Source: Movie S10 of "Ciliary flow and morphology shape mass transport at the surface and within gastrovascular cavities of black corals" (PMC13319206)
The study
The authors compare two black corals collected off Gran Canaria, the bushy, branched Antipathella wollastoni and the whip-like Stichopathes sp. They ask how colony shape and cilia relate to water flow and to the exchange of solutes and particles, both at the tissue surface and inside the connected gastrovascular cavities.

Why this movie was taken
It belongs to the observations of the coral interior. It shows one tentacle of a living A. wollastoni polyp. According to the methods, fragments of about 1 cm were submerged in seawater in a thin chamber on a glass slide and viewed by light microscopy. The image is a single greyscale transmitted-light view, with no fluorescent marker and no stated drug treatment. The paper labels the outer tissue layer ectoderm and the inner one gastroderm. The authors refer to the large object in the tentacle cavity as a particle, most likely detrital. No scale bar or clock is printed, and the frame rate of this movie is not stated.

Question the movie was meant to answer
What, if anything, happens over time to material inside the tentacle cavity?

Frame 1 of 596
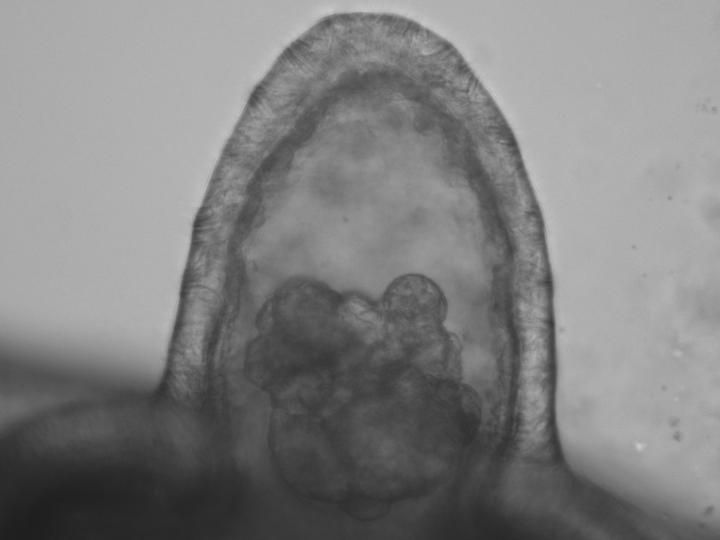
This tentacle is a blind, hollow finger of the polyp, and its lumen is an extension of the gastrovascular cavity that black coral polyps share along the colony. Its wall has two epithelia: the ectoderm, which faces the sea and in anthozoans carries stinging cells, mucus cells and cilia, and the gastroderm, which lines the lumen, with a thin mesoglea between them. In other cnidarians, gastrodermal cilia stir the cavity fluid while the lining cells take up food fragments and solutes, so one internal space serves both digestion and transport. The movie asks whether material in this space is moved, and by what: cilia would drive steady flow or rotation with the wall at rest, whereas muscle would change the tentacle's shape.

The tentacle is now distended, its thick, finely striated ectoderm clearly distinct from the darker, uneven gastroderm around an open lumen. A large mass of rounded lobes, some with a thin, sharp rim, fills much of the lumen near the base, while the tip holds mostly fluid. The authors consider it detrital; its lobes could also be shed or partly digested tissue, which brightfield cannot settle. Clear fluid separates its upper part from the gastroderm in this focal plane, so it may be free to move. One frame cannot show motion, and individual cilia are not resolved.

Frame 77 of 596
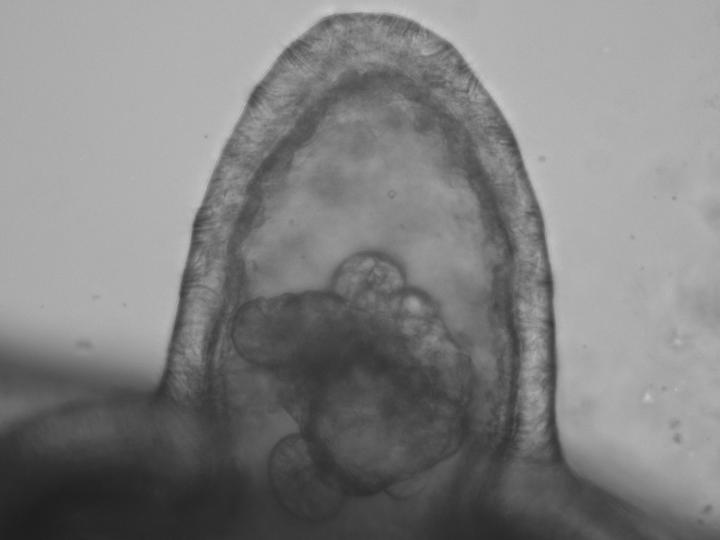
The lobed mass is free in the lumen and is being turned, at a pace that falls by about half over this interval. Its round upper lobe is carried across the top of the mass, while the neighbouring lobe swings out until it almost meets the gastroderm. Near the base, a cleft opens and a rounded lobe becomes distinct. Some lobes come into view as others are lost, so the mass is probably rolling partly through the depth of the lumen. That would explain its changing outline without breakdown, although some bending between lobes is possible. The slowing could reflect drag as the swinging lobe approaches the wall, or a weaker push.

The ectoderm and gastroderm hold their shape and position throughout, which argues against contraction of this tentacle or drift of the sample. The likeliest driver is gastrodermal cilia pushing fluid past the mass at unequal speeds, giving it torque. A small speck above it also drifts slowly toward the tip, so the fluid itself is probably moving. Flow pumped in from elsewhere in the polyp remains possible; sustained turning in one direction would favour cilia.

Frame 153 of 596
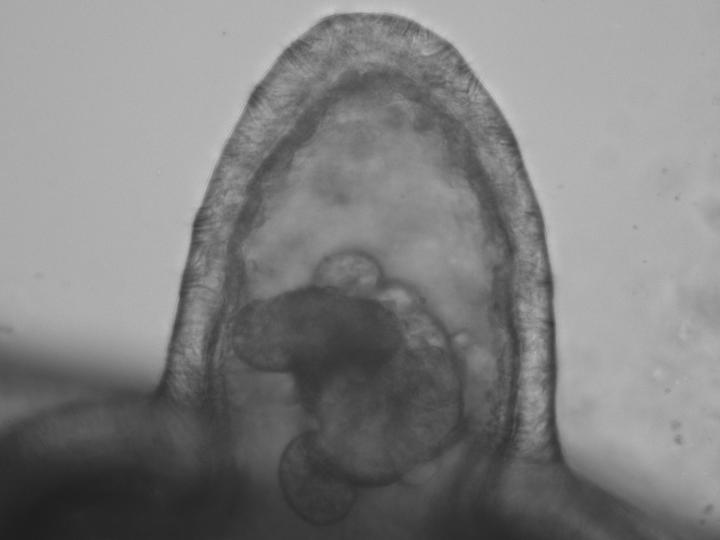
The mass keeps turning in the same sense at the same level in the lumen, but it slows markedly, to roughly a third of its pace at the start of this interval. Its tip-facing lobes are carried across toward the side where the long lobe lies, its basal lobe shifts the opposite way, and small beads on the far flank edge toward the tip. The long lobe barely leaves its place beside the gastroderm, but its inner end emerges as a dark, rounded profile while the round tip lobe sinks behind it. That fits a roll partly through depth and still gives no sign of breakdown.

The free speck does not slow with the mass. It rises tipward, turns near the upper lumen and then descends toward the base, passing through focus, so the fluid circulates and is not simply flowing in. The fluid keeps moving while the mass slows, so drag is a better guess than failing flow; the long lobe lying against the gastroderm could provide it. The wall holds its shape, so gastrodermal cilia remain the likeliest driver and a squeeze by this tentacle is unlikely.

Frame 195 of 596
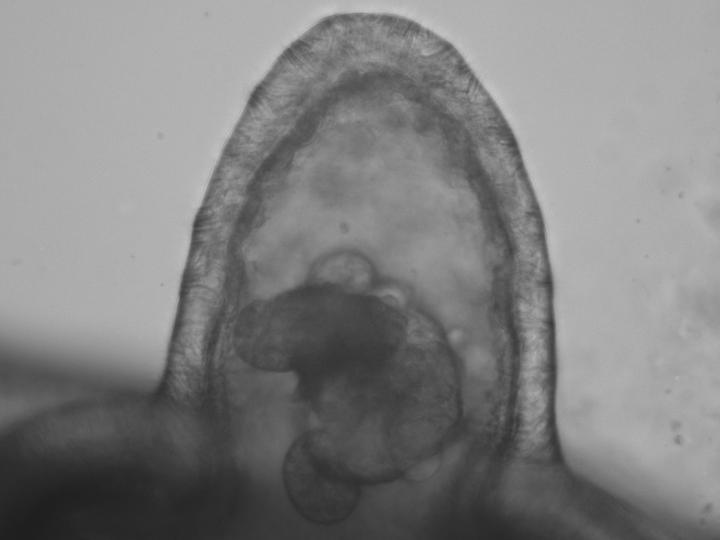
The mass has almost stopped: it still creeps in the same sense and at the same level, but at only about a seventh of the pace it had at the start. Its tip lobe and the beads beside it edge further toward the side where the long lobe lies, while the basal lobe moves the opposite way. The long dark lobe shifts slightly away from the gastroderm and its inner end extends over the main body, against the movement of the tip lobe behind it. Opposite shifts at different depths support a partial roll, and a pale, rounded edge emerging at the basal margin fits that too.

The free speck continues its descent toward the tip lobe. It is the same one that rose tipward earlier, so a single particle has traced a loop, which is direct evidence of recirculating fluid, as gastrodermal cilia could produce. Flow thus persists beside a nearly stalled mass, which again suggests that this orientation meets more drag, though a weaker torque on this face is also possible. The wall remains still, so contraction of this tentacle still looks unlikely.

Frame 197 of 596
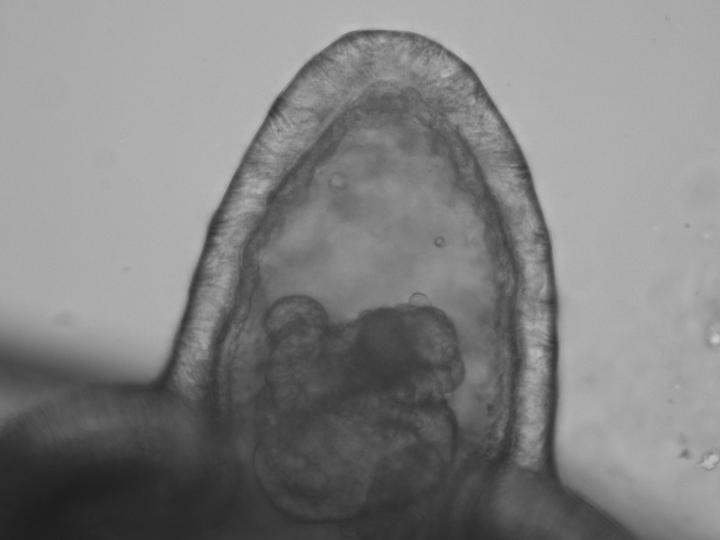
The recording almost certainly skips time here: wall, mass and specks all change at once in a single frame step, after near-stillness, so this is no sudden twitch or spin. The gap is unknown, and neither the path nor the speed of the mass can be followed across it.

After the gap, the mass is still held in the basal part of the lumen but presents a different face, with a small round lobe near one wall, a dark lobe opposite and a broad, rounded lobe toward the base. Further turning probably explains this, although bending between lobes could contribute. The crisp rims give no clear sign of breakdown.

The tentacle is slightly shorter and narrower toward its tip, while its base keeps its place. Slow muscle contraction or lower fluid pressure could do this, with refocusing adding to the apparent difference. The wall's earlier stillness therefore applies only to the first stretch. Two small specks now lie in the tipward fluid, but their motion is not yet known.

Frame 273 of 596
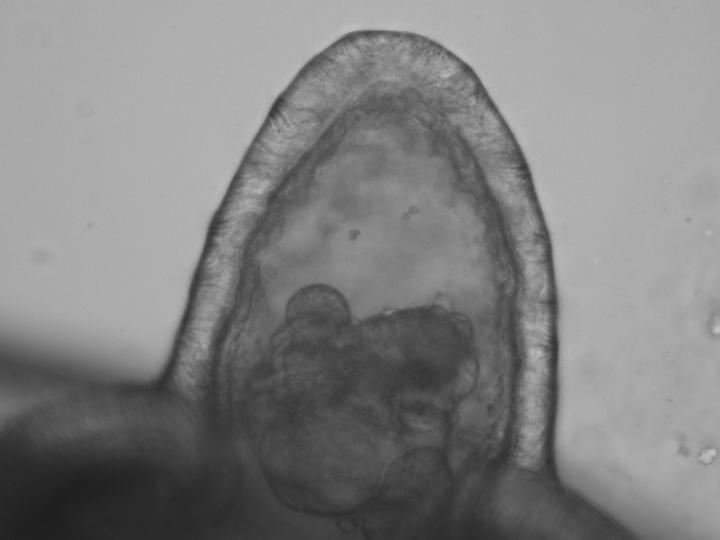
The mass is again being turned, slowly and steadily, while the tentacle wall keeps its new shape, so no ongoing contraction is needed to move it. Its round lobe rises tipward and moves away from the nearby gastroderm, and the dark lobe edges toward the opposite wall. The broad basal lobe shifts much less, while a rounded lobe becomes distinct beside it and a bead emerges at the basal margin. Unequal movement fits a roll partly through depth, though some bending or drag near the base could contribute. The lobes remain joined, with no clear breakdown.

The fluid is moving too, and more clearly than the mass. Three specks each rise toward the tip while bright or ring-like, then turn and sink toward the base as they become dark. A change of contrast on turning means a change of depth, so fluid probably runs tipward in one layer and back toward the base in another. The specks also drift toward the round lobe's flank, against that lobe's own movement. Such a closed circulation in a blind, motionless tube is what lining cilia would produce, though they are not resolved and pumping from the polyp is not excluded.

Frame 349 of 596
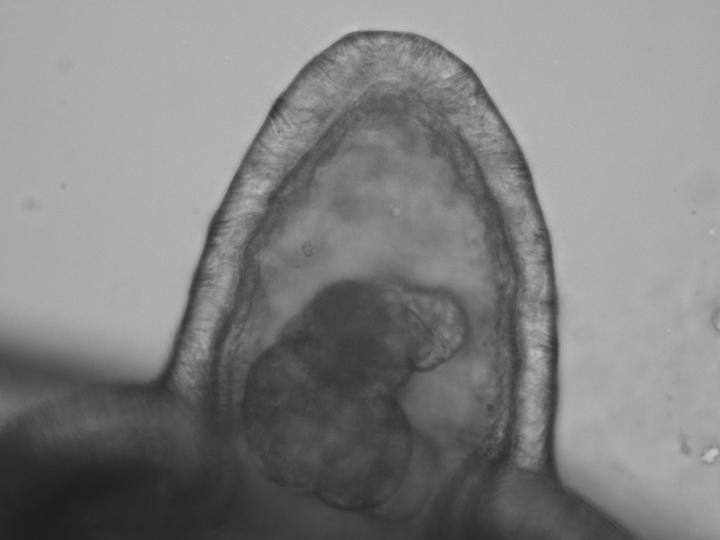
The mass keeps rolling, now mostly through the depth of the lumen, and its pace roughly doubles over this interval without help from the still tentacle wall. Its round lobe continues away from the nearby gastroderm and merges into a dark dome as lobes overlap, while a crisp new lobe emerges on that flank. The opposite lobe first nears the far wall, then draws back and exposes a pale, textured end, and the separate basal lobe fades from view. The more compact outline and darkening probably reflect lobes stacking along the light path, not compaction or digestion, although bending may contribute. The motion is continuous, so the quick change near the end is a real speeding up of the roll, perhaps because this orientation meets less drag.

Both tipward specks drift toward the flank the round lobe is leaving, opposite to its motion. One of them first turns bright and then rises tipward again, having sunk while dark, so it has begun a second loop. That strengthens the case for a layered recirculation. Gastrodermal cilia remain the likeliest but unseen driver.

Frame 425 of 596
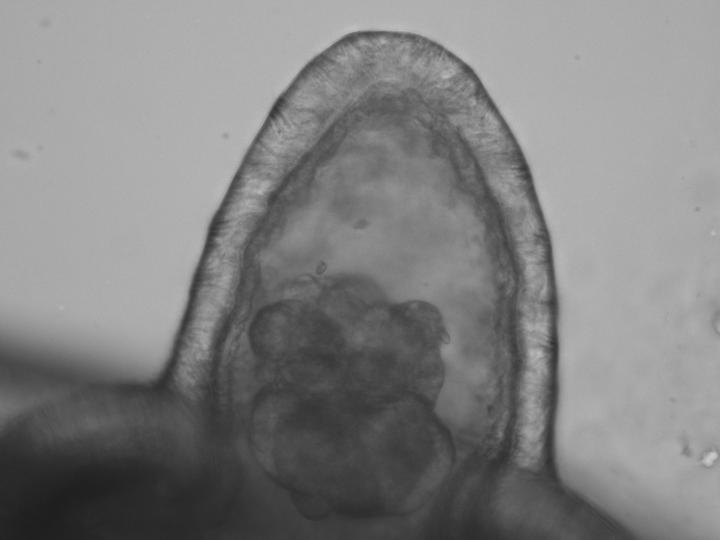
The mass reaches its fastest turning in this stretch, then slows, rolling mainly about the tentacle's long axis and probably in the same sense, so the torque has outlasted what a single push would give. The dark dome continues across to the far flank, while the pale, textured lobe draws back behind it and its blurred rim crosses the other way. Another lobe emerges and swings out toward the near gastroderm, and the basal part broadens as rims and a small bead appear. This gradual fanning out supports my earlier reading that the compact outline was overlap, not digestion. A small flap on the dark lobe could be loose material or a newly exposed edge.

One tipward speck sinks toward the mass, is carried across above its lobes in the same direction as the dark dome, then slows beside them. The other rises tipward at first, turns, darkens and sinks toward the base and the near flank, repeating its earlier loop. Fluid close to the mass thus seems to turn with it, while fluid nearer the tip circulates up one layer and down another. The wall stays still, so gastrodermal cilia, though unresolved, remain the likeliest driver.

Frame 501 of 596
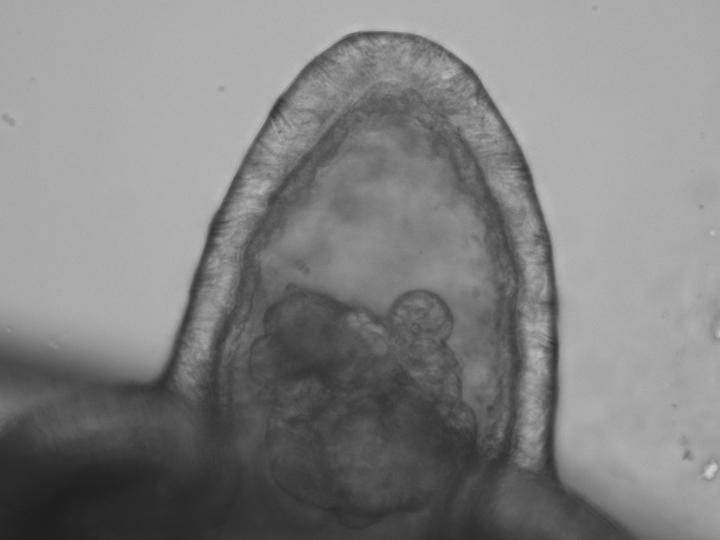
The mass keeps turning at a moderate pace and, by about frame 485, again shows almost the face it had at the start, which fits a completed turn. The blurred lobe on its tipward side sharpens as it travels toward the near flank and sinks basally, covering its neighbour. Meanwhile the far lobe edges tipward and the basal part shifts toward the far wall, so the axis of the roll probably tilts a little.

The speck beside the lobes keeps pace with the moving lobe and comes down onto its outline near the end, where it remains as a small tag. The mass may have caught a suspended particle, or the two may only overlap in projection. The other speck drifts toward the near flank and base, then turns back toward the middle as it darkens. Fluid next to the mass thus seems to circle with it. With the wall still motionless, gastrodermal cilia remain the likeliest driver, though unseen.

The far lobe clears into a pale, granular sphere as overlap decreases, so its earlier darkness was not compaction. Its flap disappears; it probably turned out of view, but a blurred speck appearing nearby means minor shedding cannot be excluded. The mass otherwise stays intact.

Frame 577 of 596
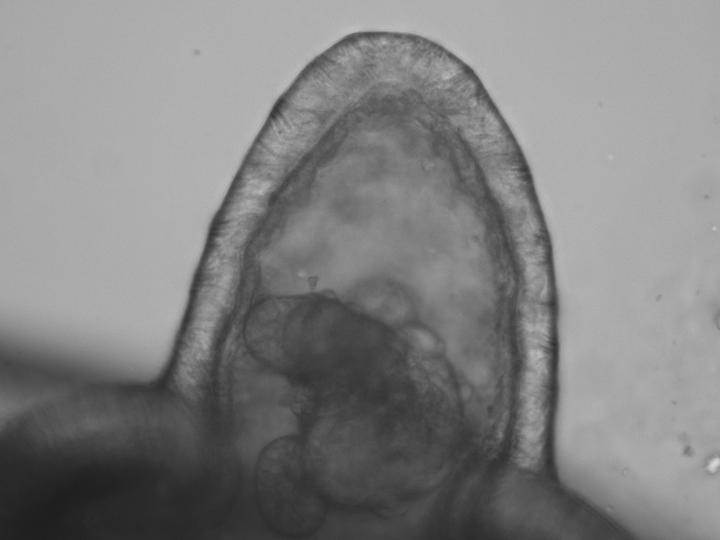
The mass is still being rolled, again mainly about the tentacle's long axis, because its lobes cross in opposite directions at different depths. The pale, granular sphere drifts back toward the near flank and blurs out of focus, while the particle that settled on the dark lobe is carried with that lobe's surface toward the middle. It first lies flat on the outline, then stands out on a narrow contact, so it is probably stuck to the lobe, although chance overlap is possible. The dark lobe itself reaches the near gastroderm, at least in projection, and a thin-rimmed pale lobe emerges from behind it. Cilia there could now push the mass directly as well as through the fluid, though this is a guess.

The free speck first moves toward the middle with the dark lobe, then turns from dark to bright and moves back toward the near flank, as the sphere does. It thus follows the mass at two depths, as expected if nearby fluid circles the long axis together with it.

Near the base, a rounded lobe separates in outline and clear fluid opens between it and the dark lobe. It still touches the basal body, so roll or bending explains this without fragmentation. The wall stays still, leaving unseen gastrodermal cilia the likeliest driver.

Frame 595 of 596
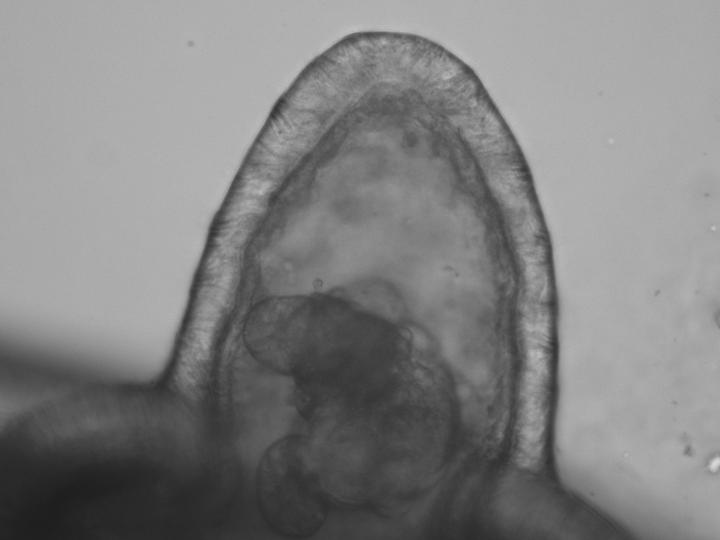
The mass is still being rolled about the tentacle's long axis in the same sense, though slowing, so the torque persists to the end of the recording without visible contraction of the wall. The particle on the dark lobe creeps toward the middle and the lobe's inner end advances over the main body, while the blurred sphere behind drifts toward the near flank. The particle now barely touches the outline, so firm attachment is not certain. The thin-rimmed pale lobe beside the near gastroderm becomes more exposed, but the basal lobe barely moves, perhaps because the base is hindered.

The fluid also moves in several directions: the free speck, now bright, continues toward the near gastroderm and begins to rise tipward, and one beyond the sphere creeps toward the far wall. Near the tip, a speck seems to follow the far gastroderm and curve with it, as expected if lining cilia drive a circulation, though cilia remain unseen.

Across the visible stretches, the mass turns repeatedly at changing speed, without clear fragmentation or net travel along the lumen. That could keep fluid renewed around it and help exchange with the gastroderm, but neither digestion nor uptake is shown.

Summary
The tentacle of *A. wollastoni* is a two-layered tube around a fluid-filled extension of the gastrovascular cavity, and a large, lobed mass turns in the basal part of that cavity. From frames 1 to 196 the mass rolls mainly about the tentacle's long axis but slows about sevenfold, almost stopping, while free fluid keeps moving. Time is skipped between 196 and 197, and the tentacle reappears slightly shorter. From 197 to 596 the recording is continuous: rolling is slow at first, fastest near 360–400, then moderate. The wall does not contract within either stretch.

Looking back, the mass shows nearly the same face near 485–501 as at 1. If the clips are in order and the sense of turning held through the gap, it has completed about one turn. The last face resembles that at 195 only partly: the long and basal lobes agree, but the round lobe lies elsewhere and deeper out of focus, so a tilted axis or bending is possible. Free specks trace repeated loops, rising tipward at one depth and sinking at another, and circle with the mass when close to it. One appears to settle on it near frame 490. Gastrodermal cilia are the likeliest driver, but are not resolved.

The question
Material in the tentacle cavity rotates persistently in place, at a varying pace: the mass neither travels along the lumen nor visibly breaks up, while small particles recirculate around it. The movie answers this clearly. Turning is followed in frames 1–196 and 197–596, and the pair 1/485 shows the return to an earlier orientation.

It answers the cause only partly. The still wall argues against contraction of this tentacle, and closed loops of specks in a blind tube favour cilia. In another tentacle of this species filmed for the study, specks likewise follow curved paths inside the lumen. Pumping from the polyp is not excluded; in a hydroid colony, gastrovascular flow is driven by muscle (PMC4659590). The mass's identity, its rotation speed in real time, and any digestion or solute exchange are not shown.

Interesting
1. The mass spins without being expelled or carried to the tip. Flow may have a component around the tentacle's circumference, balanced along its length, or the base may hinder the mass. Confidence: moderate. Tracer beads imaged at several depths, high-speed imaging of cilia and a ciliary inhibitor could test this.

2. The mass nearly stalls with its long lobe beside the gastroderm, although a speck nearby keeps looping. Drag probably depends on which lobe faces the wall. The first part of the turn takes a similar number of frames in both clips (about 1–51 and 490–549), so the stall is not simply a difference between clips. Confidence: moderate to low, because the frame rate is unknown and may differ between clips. Timestamped recordings over several turns would show whether the stall recurs at the same orientation.

3. The small tag on the dark lobe at the end is a suspended speck that came down onto it, so the mass may grow by gathering particles. Confidence: moderate for its arrival, low for firm attachment, since overlap in projection is possible. Longer imaging at several depths, with nuclear and mucus stains on recovered masses, could test capture and distinguish detritus from tissue.

